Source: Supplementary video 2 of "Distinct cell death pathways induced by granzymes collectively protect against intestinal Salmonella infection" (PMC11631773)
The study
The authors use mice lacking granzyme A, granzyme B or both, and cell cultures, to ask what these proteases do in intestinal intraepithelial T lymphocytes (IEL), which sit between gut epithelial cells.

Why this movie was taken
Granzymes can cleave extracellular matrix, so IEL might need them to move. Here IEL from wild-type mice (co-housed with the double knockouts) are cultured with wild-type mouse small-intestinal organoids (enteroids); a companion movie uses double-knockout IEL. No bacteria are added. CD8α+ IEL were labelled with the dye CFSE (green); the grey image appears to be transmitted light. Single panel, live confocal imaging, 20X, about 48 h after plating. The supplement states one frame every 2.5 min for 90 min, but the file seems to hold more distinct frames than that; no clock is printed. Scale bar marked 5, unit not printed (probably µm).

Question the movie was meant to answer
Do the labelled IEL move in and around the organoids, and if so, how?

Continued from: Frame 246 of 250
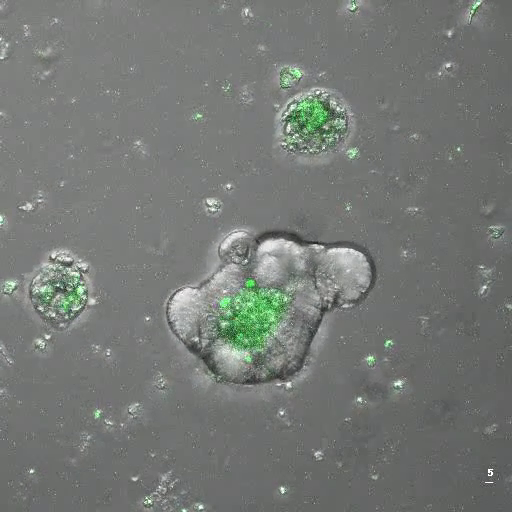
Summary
Intraepithelial T cells survey the gut by squeezing between epithelial cells, changing shape as they go. About 48 h after plating, labelled IEL were already beside the enteroid's lumen (frame 1), so how they got there was not seen. One stepped back and forth near the upper buds (frames 13–43), then stayed parked there to the end. A second moved toward the large bud and back (frames 49–60), then crawled into the lower wall and faded from view (frames 78–90). An IEL, perhaps the same one, entered the lower wall, crawled back and forth past a stationary labelled spot (frames 102–150) and repeatedly reversed (to frame 185) before fading (frame 197). Another emerged from over the luminal signal near the left-hand bud (frames 227–246). A refractile, weakly labelled cell crossed the matrix to the basal surface and crawled along the wall without visible entry (frames 1–60), then stayed there until it faded (frame 96). Most matrix cells only drifted, though a few slowly lost their label, and the enteroid wall stayed continuous. The file holds 42 distinct images, each shown for about six frames. They are 2.5 min apart by the caption, or 2.2 min if they span 90 min, so frame 120 falls at 44–50 min.

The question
Largely answered. Wild-type IEL clearly move around the enteroid: their positions and shapes change while the wall and most matrix cells shift only with the drift. They move in short steps, mostly 5–13 µm per image when active (about 2–5 µm/min if the bar is 5 µm), reverse often, pause, and stretch, spread or round up (frames 13–60, 102–185 and 227–246). One weakly labelled cell migrates through the matrix and along the basal surface (frames 1–60). Movement inside the epithelium is likely, because cells travel between the luminal border and the basal side of the wall, but a single plane cannot exclude cells above or below. Loss from the plane also makes these speeds minimum estimates. No basement-membrane crossing is shown. In the companion movie, an IEL lacking both granzymes also crawls through the enteroid, in steps of about 2–9 µm, and reverses. Granzymes A and B therefore do not look essential for crawling, but one movie of each kind cannot exclude a difference in speed or entry.

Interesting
1. The first IEL stays within about 3 µm near the base of the upper buds from frame 43 to the end, some 75–85 min, still changing shape, while others travel. It may be held by adhesion or local cues, or be a less motile subset. The pause is clear; its cause is a guess. CD103 alone may not explain it, since IEL lacking CD103 crawl more slowly inside organoids [PMC8152227]. Test: block CD103 or E-cadherin, and track IEL in 3D with subset and crypt markers.

2. The luminal signal nearly doubles, rising steadily from about frame 60, while the first IEL and the upper granular body keep their brightness and the focus looks stable. The knockout enteroid's lumen does not brighten. Dye lost by dying labelled cells may collect there: a few matrix cells fade and the small left-hand body loses its label. Epithelial export could help, as gut-type epithelial cells pump out a related carboxyfluorescein through MRP2 [PMC4730408]. The rise is clear; its source is a guess. Test: z-stacks, a death dye, an MRP2 inhibitor and unlabelled-IEL controls.

3. The small left-hand body loses much of its bright core in one interval (frame 13) and never regains it; its signal ends at about 40% or less of the start, while the upper body's core stays in place. A small organoid probably ruptured and went on disintegrating. The masses that keep rearranging inside could still be live IEL, or dead cells. The loss is clear; the cell identity is not. Test: CD8α and epithelial markers, with viability dye, in 3D.

